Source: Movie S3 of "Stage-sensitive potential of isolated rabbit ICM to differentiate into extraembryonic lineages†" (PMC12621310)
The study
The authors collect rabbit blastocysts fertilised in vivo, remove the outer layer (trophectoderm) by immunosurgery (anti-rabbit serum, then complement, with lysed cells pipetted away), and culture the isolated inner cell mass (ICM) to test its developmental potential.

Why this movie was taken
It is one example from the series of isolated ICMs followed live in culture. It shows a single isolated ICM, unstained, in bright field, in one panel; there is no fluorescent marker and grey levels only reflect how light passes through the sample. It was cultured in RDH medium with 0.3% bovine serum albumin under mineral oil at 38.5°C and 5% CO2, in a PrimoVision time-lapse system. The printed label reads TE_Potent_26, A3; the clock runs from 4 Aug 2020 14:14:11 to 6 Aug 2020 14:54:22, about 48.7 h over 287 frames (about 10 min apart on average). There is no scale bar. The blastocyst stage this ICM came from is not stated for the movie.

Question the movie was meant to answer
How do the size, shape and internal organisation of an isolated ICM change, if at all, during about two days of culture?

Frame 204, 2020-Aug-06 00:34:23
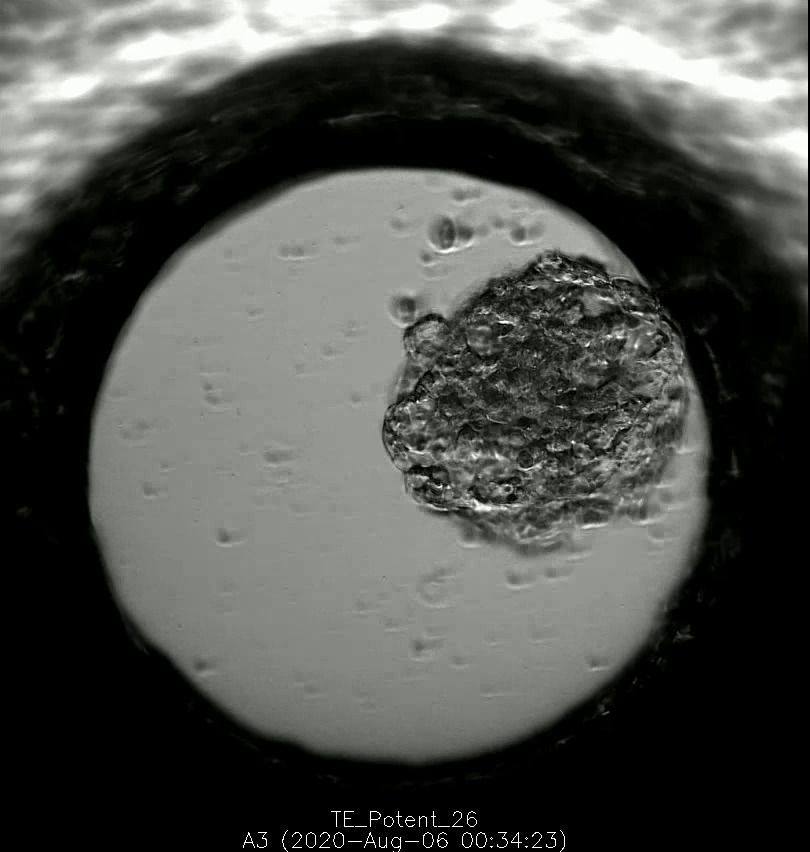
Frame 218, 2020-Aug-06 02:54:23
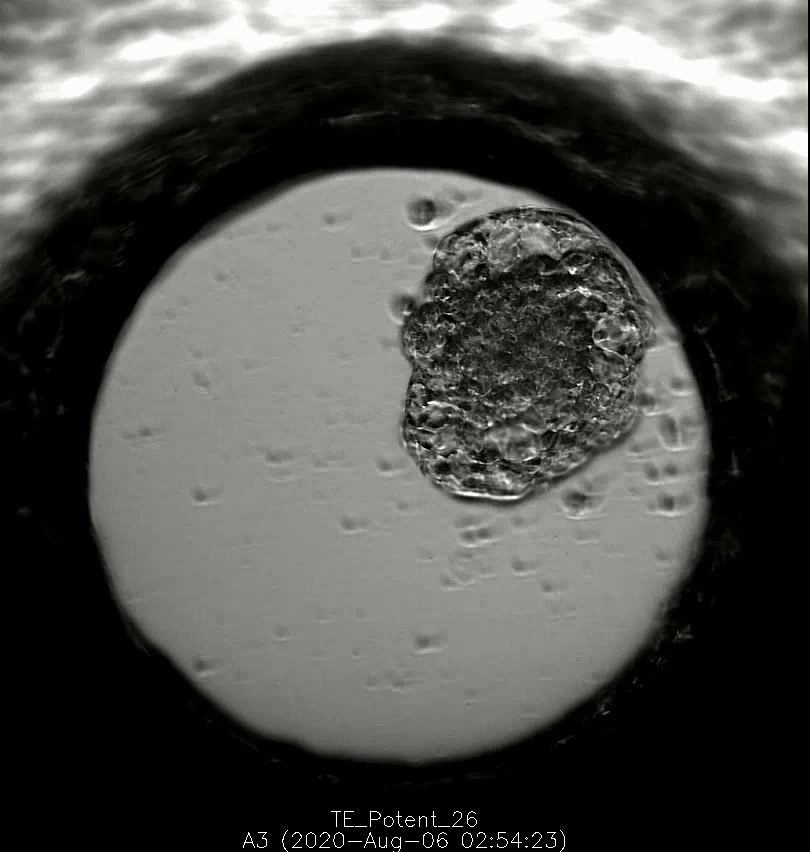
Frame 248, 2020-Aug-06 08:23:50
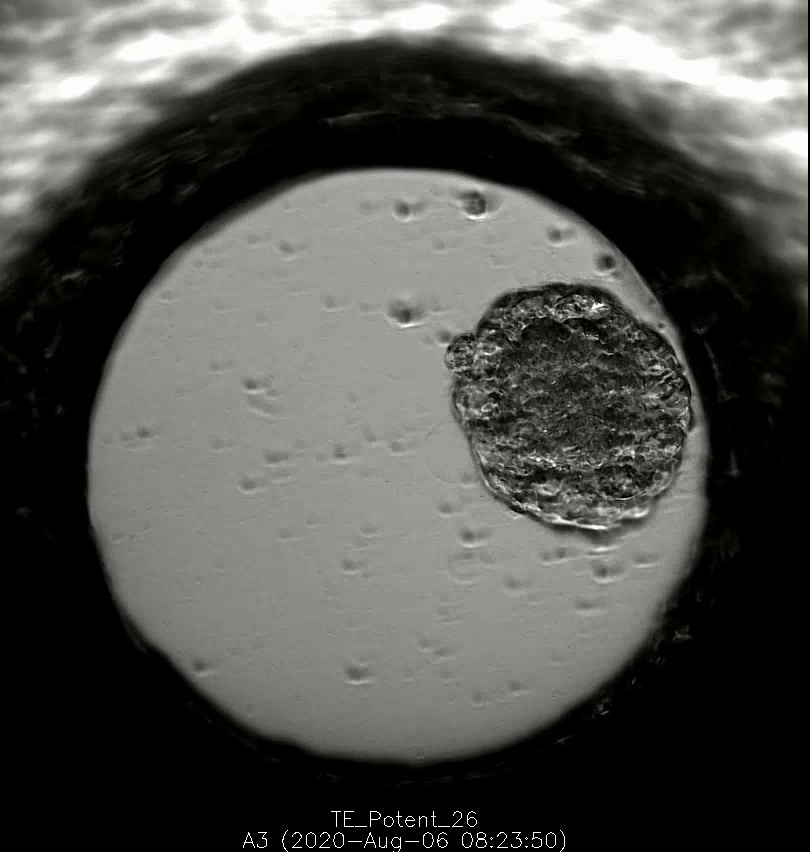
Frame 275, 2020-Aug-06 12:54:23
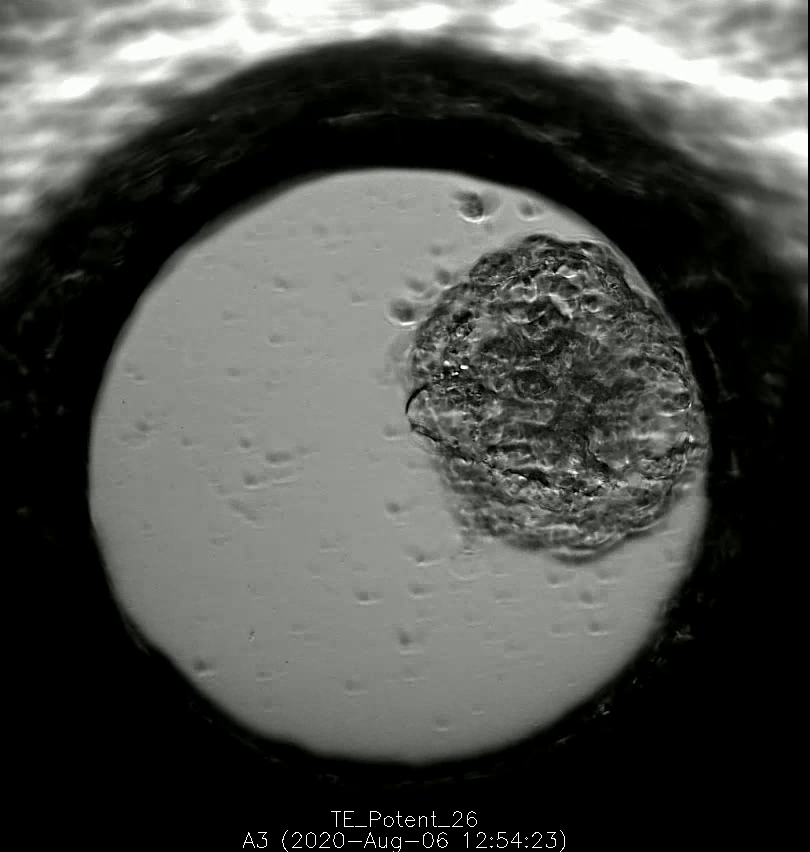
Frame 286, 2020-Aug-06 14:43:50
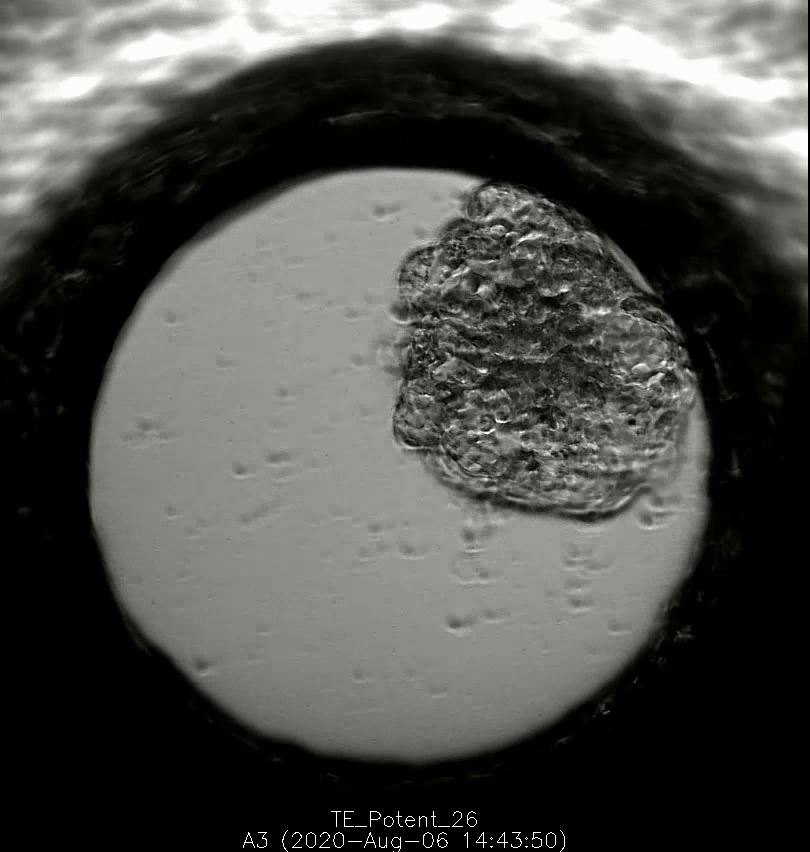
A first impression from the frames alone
One-step collapse of the rim while the dense core keeps its size. Seen: the ICM profile loses about one-third of its area in one frame interval, stays in place, and the dense core does not shrink. Regrowth takes hours. Known: intact blastocysts contract quickly and re-expand by pumping ions and water. Inferred: the isolated ICM holds fluid under joined surface cells and loses it through a leak, an actomyosin squeeze, or both. This is the strongest functional evidence in an unlabelled movie that a barrier has formed, although no clear blastocoel is ever seen. Barrier function alone does not identify trophectoderm, because a primitive endoderm covering might also hold fluid.

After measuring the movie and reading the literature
Cell ball without trophectoderm deflates and refills
A single rabbit inner cell mass stripped of its outer layer grew a pale shell around a dense core and twice lost about a third of its outline area within ten to thirty minutes before regrowing over hours, much as a blastocyst does, although in this kind of structure the new outer layer is usually primitive endoderm.

What could not be tested comes first: there is no 3D volume, tracer, fast imaging or stain of this individual, and only one halo-type structure was filmed.

A rabbit inner cell mass stripped of trophectoderm first behaves as a solid ball. For about 100 frames no one-step fall exceeds 6.8%, and the one three-frame dip of 11% is undone in two frames. It then grows a paler rim around a dense centre and begins to rise and fall.

The fall between frames 240 and 241 is real: 32.6% of the outline area in one interval, in both height and width, with a fixed well wall and steady light. The object stays small through the next dozen frames while it moves and turns, then regains 95% of its size over about 2.7 h, which a roll or refocus would not do. One other event is as clear, 30% at 209-212. The claimed precedent at 178-179 is not: even over three frames its 17% is matched by ordinary rises of up to 18%.

The core claim is only partly right. The darkest centre is unchanged, but three of four definitions shrink by 12-27%; tissue outside the darkest core falls to about half.

Both other movies shrink abruptly too. The type A isolated ICM of Movie S2, with an obvious cavity, shows falls of roughly 25-38% and refilling; the intact embryo of Movie S1 does so by eye. Neither is a second halo-type case. The best reading is a shell that holds fluid, loses part quickly and refills. A loose rim that tightens without a sealed space remains possible, and leak or squeeze cannot be separated.

The source paper labels this movie a 'halo' cavity, and fixed examples show an empty ring around a central mass. In that class the outside layer is mostly SOX17-positive in 93.6%, without CDX2 in 26 of 31, and GATA6-positive and GATA3-negative in the example shown; some shells, especially from stage IX, are instead largely unmarked. The reader's caution that a barrier need not be trophectoderm is well placed, and a primitive-endoderm-like shell is likelier here. Figures 5 to 9 do not plot size over time, and the Figure 5 stills end at 24 h, before these collapses.

Rabbit blastocysts were reported in 1929, as cited in a check, to contract and re-expand, and cavities in mouse ICMs covered with primitive endoderm are known. What is left as new is collapse and regrowth in a halo-type isolated ICM: two large events in one individual.

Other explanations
1) Rotation of an elongated body, or focus change: about 6%. For: frame 240 has a blurred lower lobe and 241 is crisp; the object rolls; three-frame rises of 16-18% show pose or mask noise. Against: both axes shrink, it stays small in every frame 241-252 through new poses, and recovery is gradual.
2) Active tightening of a loose cell rim with no sealed lumen: about 8%. For: cellular rim, no single large cavity, and the core also darkens. Against: speed, slow regrowth, and the cavity-bearing S2 comparison. Bright field cannot exclude it.
3) Shedding or lysis of cells: under 2%; no matching debris in 241-243.
4) Segmentation, splice, lighting or stage error: under 1%.
5) Within the main explanation, a trophectoderm or uncommitted shell: about 20%; no marker in the movie, and some type B shells are triple-negative.

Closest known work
Nearest opened: PMC5680175 (passages): mouse E4.5 isolated ICMs cultured 24 h are covered by primitive endoderm and 12 of 32 contain a cavity. Same: primitive-endoderm-covered isolated ICM with a cavity. Left as new: abrupt collapse and refilling over time, here in rabbit.
PMC12621310 (source, opened): same movie; halo cavity and SOX17 shell reported; no collapse described.
PMC6993169 (passages): human blastocyst collapse (over 50% volume loss) versus contraction; cites Lewis & Gregory 1929 for repeated contraction and re-expansion of rabbit blastocysts, and Niimura 2003 for mouse (neither opened). Same: fast fall, slow re-expansion. Differs: intact embryos with trophectoderm.
Not opened, listings only: PMC10546075, PMC3617173, PMC3162003.

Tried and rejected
Main-movie segmentations that failed: a check (no output), a check (filled the well), a check (leaked into wall debris); a check is used. S2 segmentations that filled the well; a check is used. Movie S1 was not segmented because the embryo sits half behind the well edge; a check only chose frames. The 178-179 precedent was rejected as a one-step event, and 176-179 as not separable from ordinary three-frame changes. A regular rhythm was dropped: too few events. Limited open-access searches listed no paper whose title or opening describes collapse of a primitive-endoderm-covered ICM.

